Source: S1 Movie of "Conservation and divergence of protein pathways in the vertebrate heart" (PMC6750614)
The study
The authors compare the heart proteomes of pig, mouse and two frogs (Xenopus laevis and X. tropicalis), then use TALENs to mutate Kcp, a secreted cysteine-rich protein, in X. laevis and test what it does in the heart.

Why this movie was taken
It is part of the live imaging of mutant and control froglets. It shows a living, sedated Stage 64 X. laevis froglet, given in the caption as Kcp Δexon2/Δexon2 (premature stop in exon 2); the on-screen label reads only "KCP-F1.4". Single panel: greyscale is the ultrasound image of the body, red is blood flow by Doppler. The caption puts dorsal at top and ventral at bottom, although the methods say animals lay dorsal side down with the probe above. Printed depth scale in mm (1 to 8); frequency printed as 40 MHz (methods say 30 MHz). A green trace and a BPM readout run below; the paper does not explain them. Frame counter 1 to 100; no clock, frame interval not given.

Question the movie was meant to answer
What does blood flow look like in the heart of a live froglet carrying the Kcp mutation, and how does it compare with controls?

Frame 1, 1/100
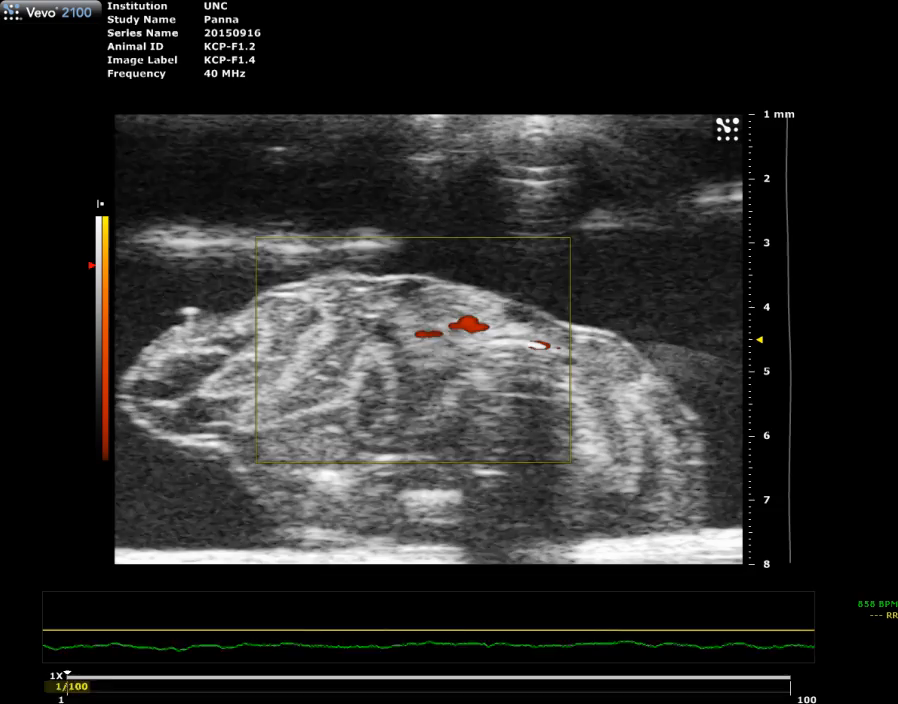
A froglet near the end of metamorphosis circulates blood with a three-chambered heart. In *Xenopus*, body veins drain through the sinus venosus into the right atrium and pulmonary veins into the left; both fill one trabeculated ventricle, which ejects through the valved outflow tract to the arterial arches. Valves keep each beat moving forward. Kcp is secreted and, in other systems, enhances BMP and suppresses TGF-β or activin signalling (PMC10315795), pathways that also shape valves. The experiment asks whether blood still moves normally through a heart reported to carry a premature stop in Kcp.

Here moving blood is detected in two small neighbouring places, the larger about 0.6 mm long and about half a millimetre beneath the skin facing the probe. They lie behind what is probably the head (the tapered end), so they may mark heart lumen or nearby vessels. A third, rearmost signal is only a rim around a very bright echo, so it may be a reflector artefact. The shallow position would suit a ventral heart if the animal lies on its back, as the methods say, but conflicts with the caption. Chamber walls and valves cannot be resolved confidently.

One frame cannot separate a pause between beats from weak flow or a missed plane. The flat trace, blank RR value and implausible 858 BPM give no usable heart rate, and no defect can yet be inferred.

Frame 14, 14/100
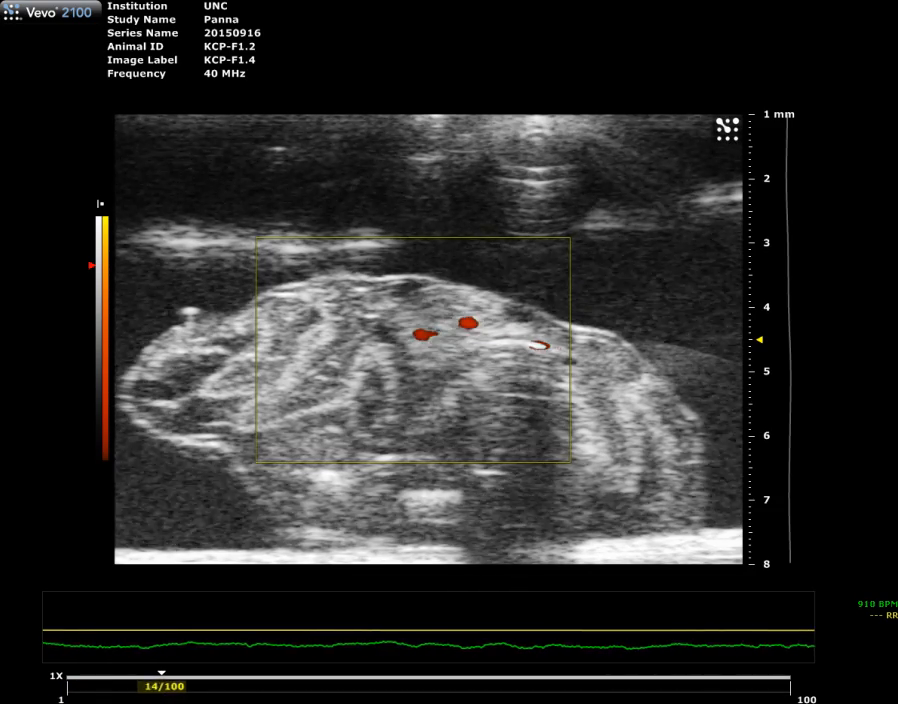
The heart, or a vessel beside it, is carrying pulsatile blood. Flow first fades in the headward site and then drops abruptly in the middle one, leaving only slivers in both. It returns in both together, with the middle site briefly the larger, and its bulk then surges headward to about 0.6 mm across while the middle patch shrinks and touches it through a narrow neck. By now both sites are small and separate again. Because the body outline holds still while flow peaks first in the middle and then headward, blood probably passes through connected spaces in successive phases of a beat, such as ventricular filling followed by ejection into the outflow tract. Which space is which remains a guess, since no wall or valve is seen moving and this single-colour scale does not show flow direction.

The rearmost signal barely changes through the surge and keeps hugging its very bright echo, which strengthens the reading that it is a reflector artefact and not moving blood.

The mutant therefore shows probable pulsatile flow, but one surge without a frame interval gives neither rate nor regularity, and backflow through a valve cannot be judged.

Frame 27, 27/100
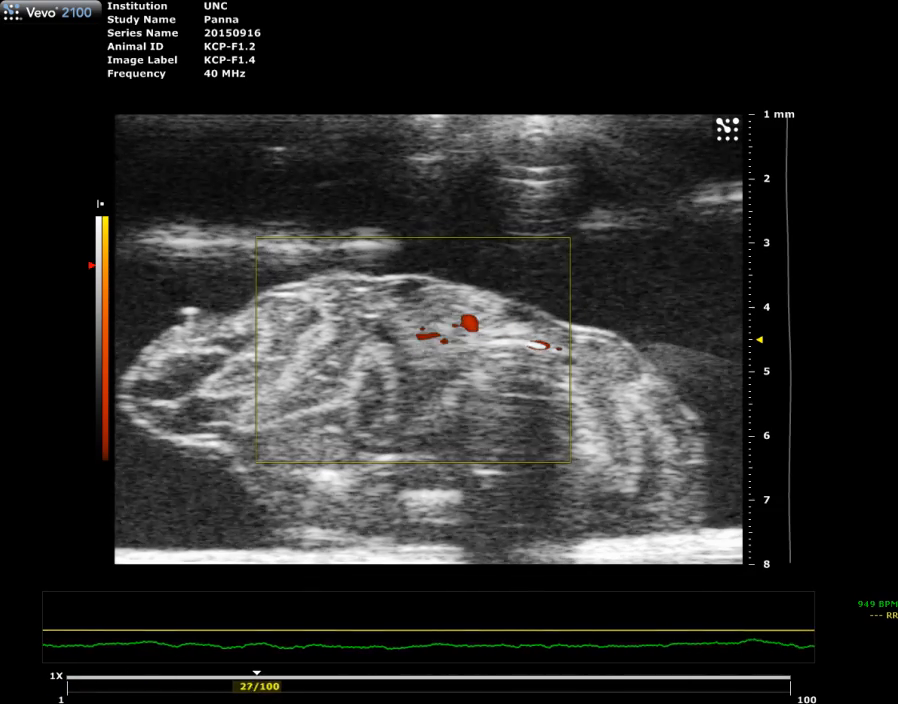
The heart, or a large vessel at its exit, has probably gone through another beat. Moving blood first builds up in the middle site while the headward site fades to specks. The headward site then abruptly refills to about 0.5 mm and joins its neighbour in one stretch about 1.1 mm long, roughly 15 frames after the first surge, before both break up and the headward signal thins again. This second headward surge strengthens the case for repeated pulsation, and the brief bridge suggests one continuous lumen, though Doppler signal can bleed across a thin wall.

A frog ventricle lies behind its outflow tract, so filling behind followed by ejection headward would fit. Atrium and ventricle alternating remains possible, because flow direction is not shown and no valve is visible.

The rear signal keeps its fixed core but twice scatters along the bright echoes for about 0.8 mm, once while the middle site is still full and once just before the surge. Two bursts within one cycle, at different phases, do not look like a simple shaking by the pulse; a local twitch of the reflector or a small vessel beside it are both possible.

Rhythmic flow therefore seems to persist in this mutant, but two surges cannot establish regularity, and normal pumping would need a control for comparison.

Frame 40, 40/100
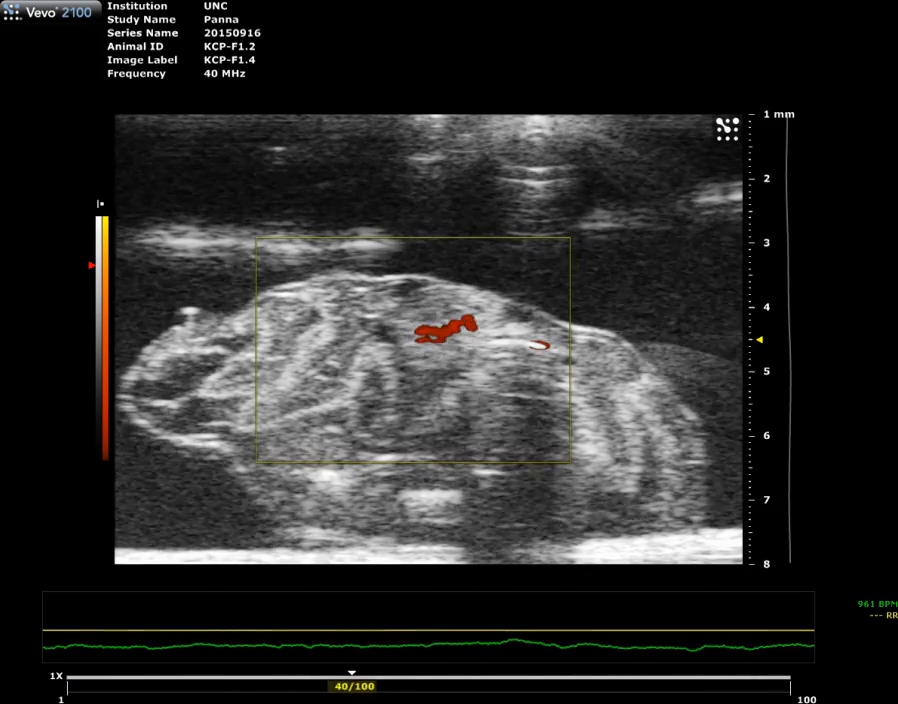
The heart, or the vessel it empties into, appears to go through a third cycle, and its phases are clearer this time. Moving blood first builds up in the middle site while the headward site dwindles. The middle flow then shrinks and the headward site falls silent. Flow returns first in the middle site, with only its front edge crossing the junction, and one frame later fills both as one stretch about 1 mm long. That stretch is now thinning but still joined.

This refines the earlier picture of alternating neighbours, because the middle site carries flow in both phases and leads at the surge. A ventricle filling, slowing briefly, then ejecting into an outflow tract headward of it would fit; so would an atrium emptying into a ventricle. The longer-lasting junction strengthens the case for one connected path, probably through an open valve, though none is resolved.

Before the surge the rim around the rear reflector thins and the fleck beside it disappears. Around the previous surge that fleck was present and the rear signal enlarged, so this signal keeps no fixed phase with the pulse.

A headward surge in each interval so far suggests repeated beating in this mutant. Stroke volume and backflow remain unmeasured.

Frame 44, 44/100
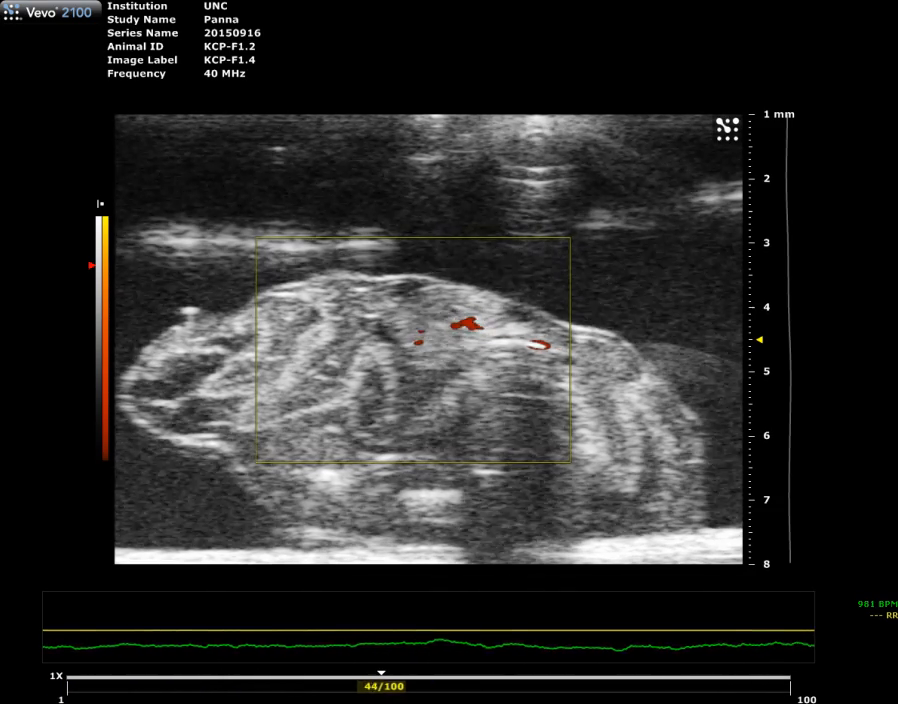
The heart, or the vessel it empties into, is finishing the headward surge and probably starting to refill. Moving blood first separates at the junction, then the headward flow shrinks step by step to two specks, while the middle site keeps its flow, gathers into a compact patch and spreads slightly rearward to about 0.5 mm.

The headward site thus gains flow abruptly but loses it gradually, as expected of an outflow tract or artery where blood is driven in by contraction and then slows as pressure falls. In adult frogs the muscular conus contracts after the ventricle, which could also prolong the decline. Persisting middle flow would then be early ventricular filling, though an atrium refilling after emptying into a ventricle remains possible.

The break could mark a valve closing, but blood merely slowing below the detection limit would look the same. The mutant's relaxation phase therefore follows the earlier pattern, with backflow still unjudged.

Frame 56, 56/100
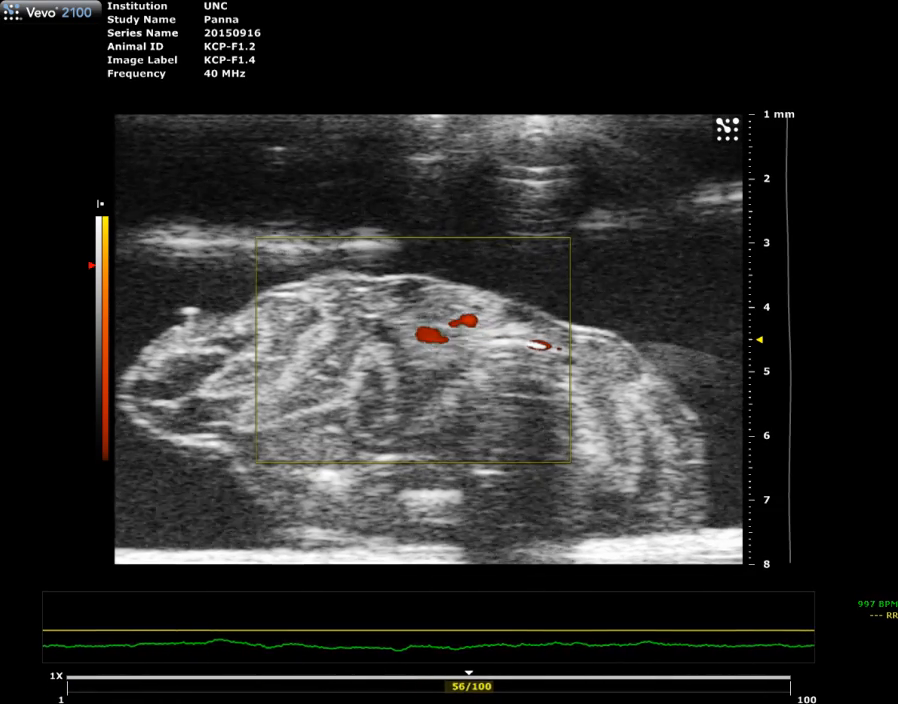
The heart, or the vessel it empties into, drives a fourth pulse, and this one shows the order of events best. Moving blood in the middle site first swells a little, then narrows to a compact patch while the headward site is nearly silent, as if filling were slowing. Flow then jumps in the middle site, reaches headward as one stretch that lengthens over two frames from about 0.9 to 1.1 mm, and shifts its bulk into the headward site. By now the two have separated, each about half a millimetre long.

A peak that moves from middle to headward makes the middle site the likely upstream space. Ventricle emptying into outflow tract remains my preferred guess, though atrium into ventricle would give the same order, and flow direction is still inferred.

A comparable joined stage came about 15 frames earlier, and the earlier surges were spaced alike, so the beat looks fairly steady. In this mutant the headward pulse therefore recurs in sequence, without revealing valve leakage or ejected volume.

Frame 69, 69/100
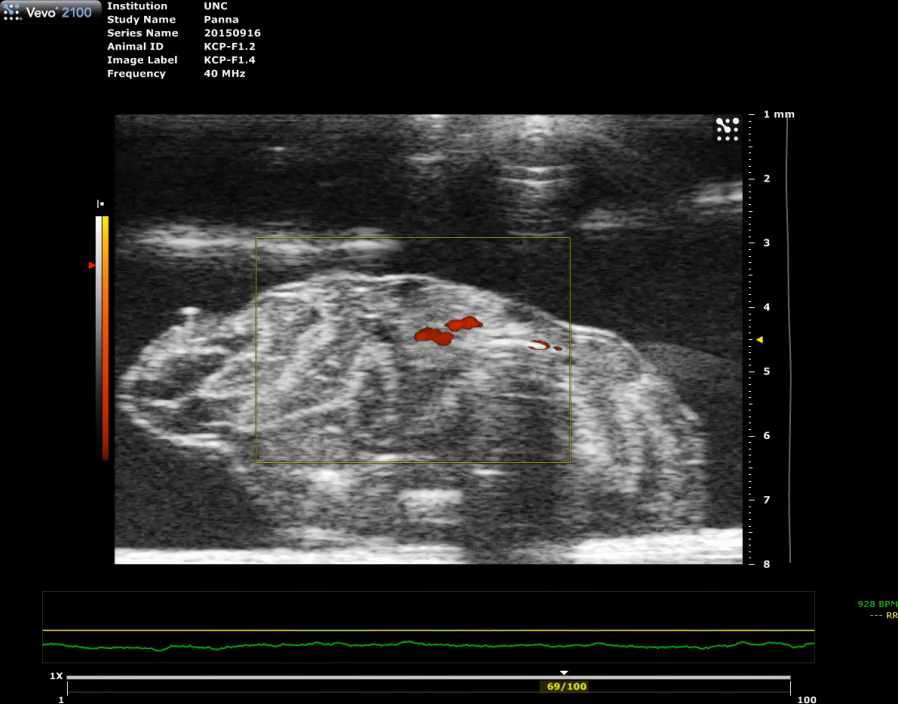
The heart, or the vessel it empties into, completes one more cycle and fires a fifth pulse. Headward flow fades, briefly recovers as a small patch nearer the junction, then vanishes, while blood keeps moving in the middle site, which gathers into one compact patch. Flow then jumps to a joined stretch about 1 mm long, strongest in the middle site, before its bulk moves headward and the two patches nearly part. Repeating this order, about 15 frames after the last pulse, supports a fairly steady beat with the middle site upstream. Ventricle into outflow tract remains my guess.

Just before this pulse, the rear signal spreads for a few frames to about 1 mm along its bright echoes, then collapses to its usual core. It resembles the two smaller bursts around the second pulse. Venous blood returning toward the heart could do this, but it follows the reflectors and appears in only some cycles. Tissue or lung moving slightly is likelier, though the movement must be local, because the rest of the body stays still to within a few micrometres.

The mutant's forward pulse therefore continues through this disturbance; valve leakage and output remain unmeasured.

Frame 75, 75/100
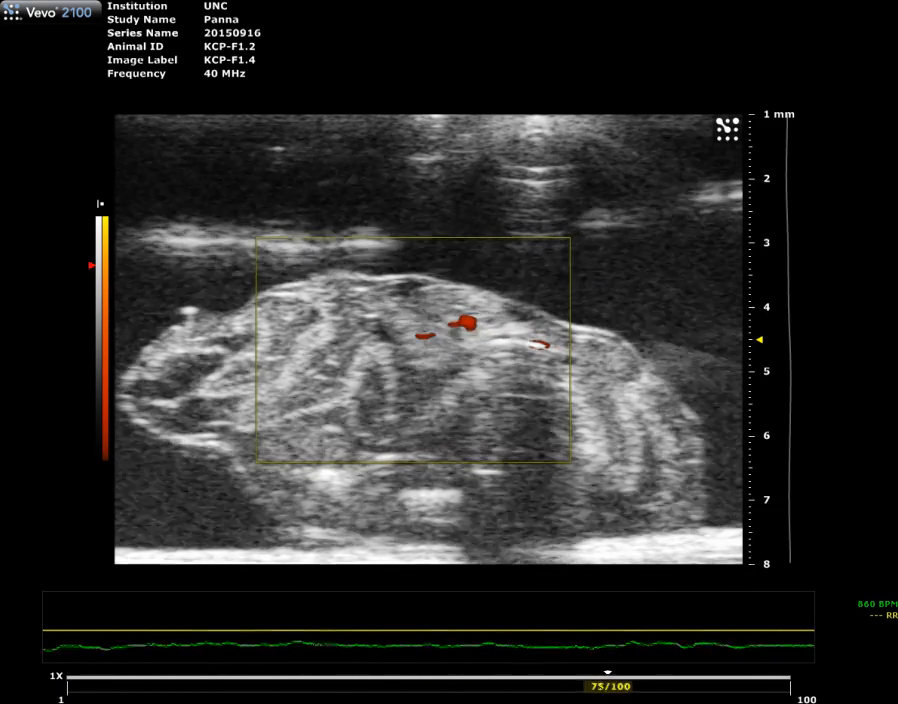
The heart, or the vessel it empties into, is winding down its fifth pulse and probably beginning to refill. Headward flow drains away step by step, from about 0.6 mm to a thin sliver half that length. In the middle site, flow first breaks near the junction, then gathers into a thicker patch at the rear end, with a thin tail still pointing headward. Because one site fades while the other concentrates, a general loss of Doppler sensitivity is unlikely.

The headward decline has already taken six frames, about two fifths of the roughly 15-frame cycle, so this slow run-down after a fast rise repeats the pattern of the fourth pulse. An outflow tract losing pressure while blood enters a relaxing ventricle behind it would fit, though an atrium refilling behind a ventricle remains possible.

The rear signal keeps only its core by the reflector, and the disturbance before this pulse has not returned. Relaxation in this mutant therefore looks repeatable, but the fading headward flow cannot show whether a valve has sealed or leaks.

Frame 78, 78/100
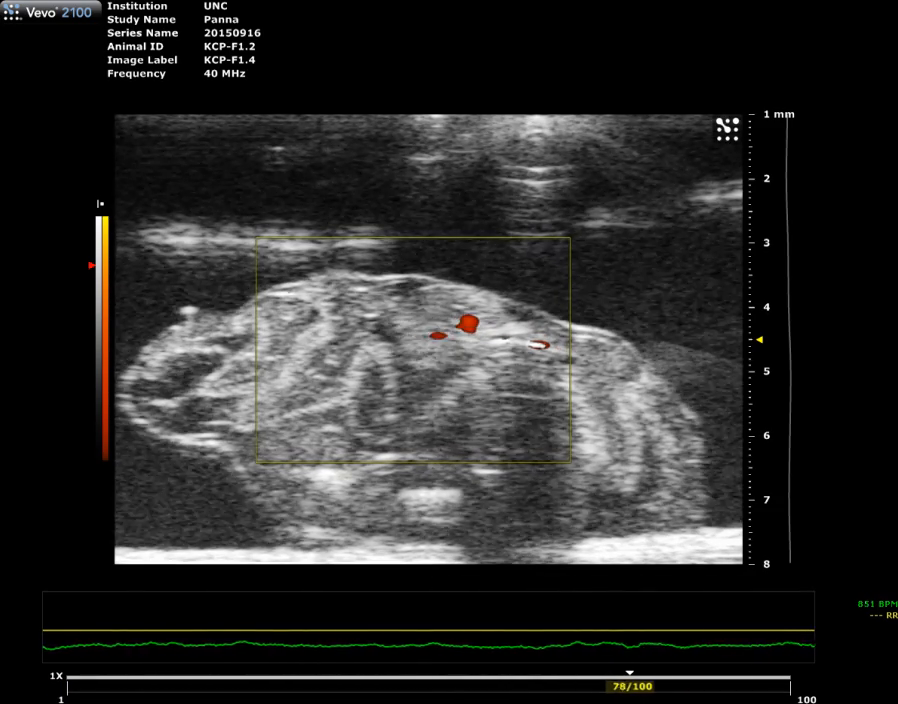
The heart, or the vessel it empties into, is probably nearing the end of its pause between pulses, with blood still moving mainly in the space upstream. Flow in the middle site draws in its headward tail and rounds up into one compact patch about 0.3 mm across, the state that came just before the fourth and fifth pulses. With the pulses about 15 frames apart, the next surge should be close. A nearly filled ventricle would fit, though an atrium remains possible.

Headward, the last flow persists as a speck of about a quarter of a millimetre, and it now lies roughly 0.2 mm closer to the junction. The whole body also shifts, but by less than 10 micrometres, far too little to explain this. Blood may still be swirling near a closing outflow valve, or leaking back through it; a heart relaxing inside the body could also carry the lumen rearward. Without flow direction, the shift is not evidence of regurgitation in this mutant. Scanner frame averaging, if used, could also prolong the fade, so the slow decline need not be purely physiological.

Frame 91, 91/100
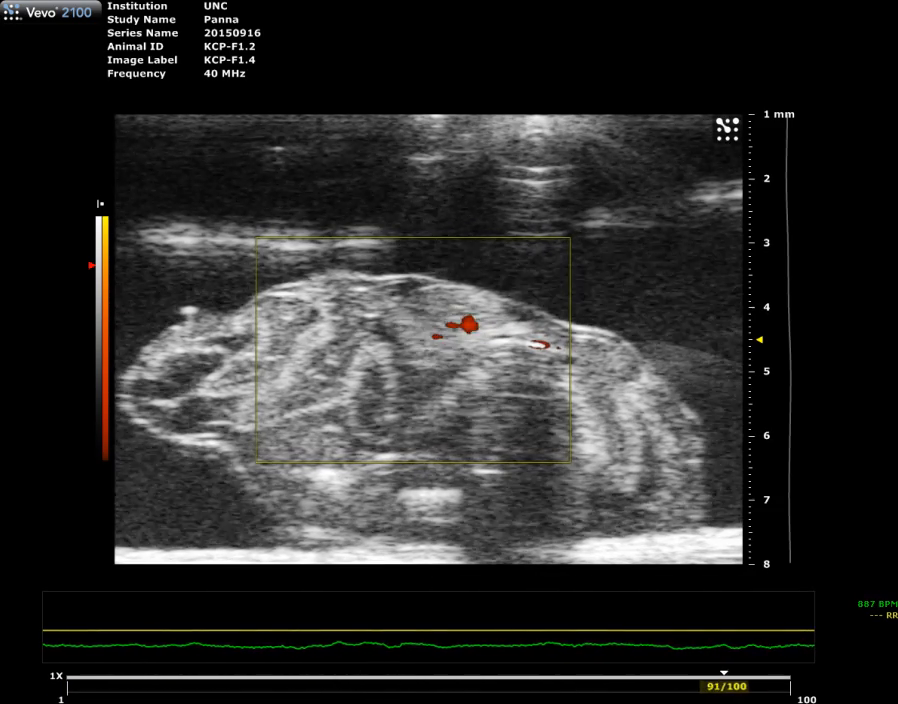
The heart, or the vessel it empties into, fires its sixth pulse when the roughly 15-frame spacing predicted, then runs down toward another pause. Moving blood jumps from a compact patch in the middle site to a joined stretch about 1 mm long, strongest upstream. Within three frames its bulk sits headward, about half a millimetre long, while middle flow breaks into two small pieces. Headward flow then fades to specks as middle flow regathers, consistent with a ventricle emptying into an outflow tract and refilling.

The middle signal's sharp drop makes scanner averaging, which I raised earlier, an unlikely full explanation for the slower headward fade. The last headward speck again lies nearer the junction, as it did after the second, fourth and fifth pulses. After the first and third pulses the lingering specks stayed mostly at the far headward end, so the shift is frequent but not a fixed part of every beat. Swirling near a closing valve, slight backflow or lumen movement could each produce it.

This mutant's rhythm looks steady over these few beats, but valve competence remains untested without flow direction.

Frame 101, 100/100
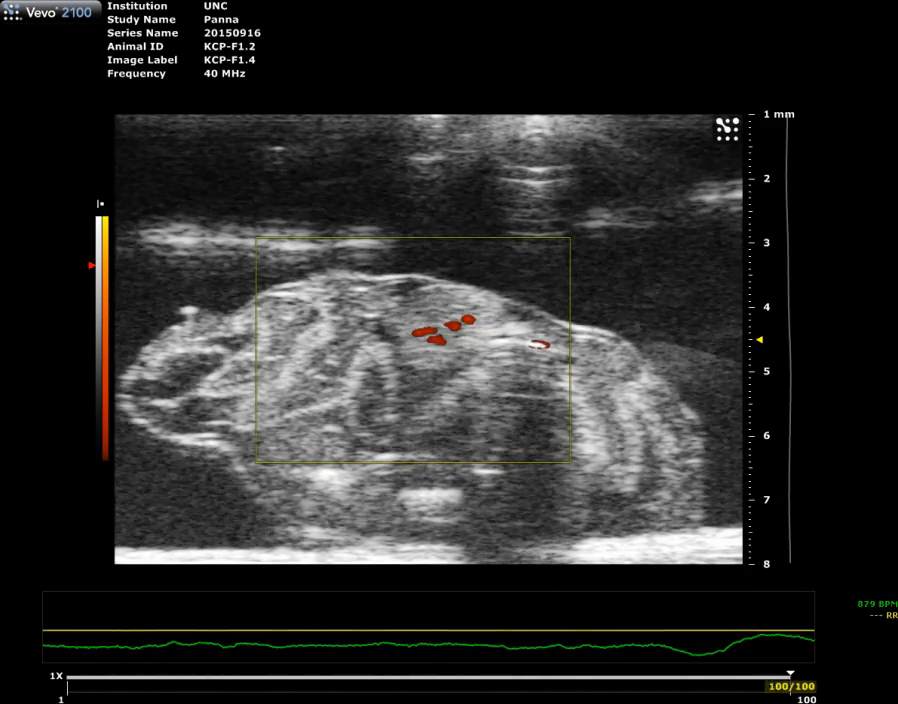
The heart, or the vessel it empties into, finishes its pause and fires a seventh pulse, again about when the roughly 15-frame spacing predicted. Blood keeps moving in the middle site as one compact patch while only a speck persists headward, lying near the junction. Flow then jumps within one frame to a joined stretch about 1 mm long, strongest upstream, and a frame later its bulk has moved headward. It then breaks up just as quickly, leaving two small patches in each site. The headward pair could reflect the spiral fold that divides the frog conus, but patchy flow falling below detection is as likely.

The physiological trace makes one slow dip and rise here but stayed nearly flat through several earlier pulses, so it does not follow this beat; movement is a likelier source.

This mutant therefore sustains repeated, fairly even pulses, probably ventricle into outflow tract. That argues against gross pump failure during the clip, but rate, output, leakage and any subtle Kcp effect need flow direction, timing and a control.

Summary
A frog heart fills one ventricle from two atria, then ejects through a valved outflow tract, so connected spaces should carry flow in succession. This froglet shows that kind of sequence in two neighbouring sites, probably ventricle (middle site) and outflow tract (headward), though atrium and ventricle remains possible. Seven headward surges begin near frames 8, 22, 37, 52, 66, 81 and 96, at intervals of 14.5 to 15.2 frames (mean 14.8).

In each well-followed beat, blood gathers in the middle site while headward flow fades (78), flow jumps into a joined stretch about 1 mm long that is strongest in the middle site at first or in equal share, then its bulk moves headward before the sites separate (56). Headward flow then declines over several frames (69–78). The rearmost signal stays on a bright reflector and is probably mostly artefact. Walls, valves and flow direction were never resolved.

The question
The movie answers the question partly. This froglet, reported as a Kcp mutant, has repeated, even pulsatile flow that passes between two probably connected spaces. Frames 40, 56 and 78 show the joined, separated and pre-pulse stages; frame 100 shows the seventh pulse breaking up. Gross pump failure is therefore unlikely during the clip.

It does not show whether flow is normal. The wild-type clip (S2) cuts across the body and shows a broad flow area of about 0.5–0.9 mm², against 0.04–0.26 mm² here, but another mutant (S3) reaches about 0.5 mm², so plane and position can explain the difference. Flow recurs about every 17 frames in S2, less cleanly, and about every 13–14 in S3. The frame interval is not printed, so these are not heart rates, and no slowing of the mutant is shown. Regurgitation and output cannot be judged; the 788–997 BPM readout is implausible. Labels need checking: this clip and S3, called independent replicates, both print Animal ID KCP-F1.2, and the ventricle clips captioned wild-type (S5) and mutant (S6) print "null" and "het".

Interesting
1. Headward flow at frame 100 forms two side-by-side streaks, and similar splitting appears at 22, 39–43 and 59. The spiral fold dividing the frog conus could separate two streams, but patchy detection could mimic it. Confidence is low. Directional Doppler in cross-section, then histology of the same heart, would test it.

2. The last headward flow lies closer to the junction after the second, fourth, fifth and sixth pulses (34, 62, 78, 91), but mostly not after the first and third (18, 49). It is frequent, not obligatory, and its cause is unknown. Swirling at a closing valve, slight leakage or lumen movement could each explain it. Pulsed-wave Doppler at the junction in mutants and controls would separate them, and matters because BMP signalling, which Kcp enhances elsewhere (PMC10315795), shapes valves.

3. The rear signal flared to about 1 mm at frame 63, after smaller bursts at 17 and 22, yet the beat kept its spacing. The rest of the body did not move measurably during the flare, and a small whole-body shift at 75–78 produced none, so a general breath movement fits poorly. Local lung or tissue movement is my guess, with venous return less likely. Simultaneous respiration recording and M-mode imaging would tell.

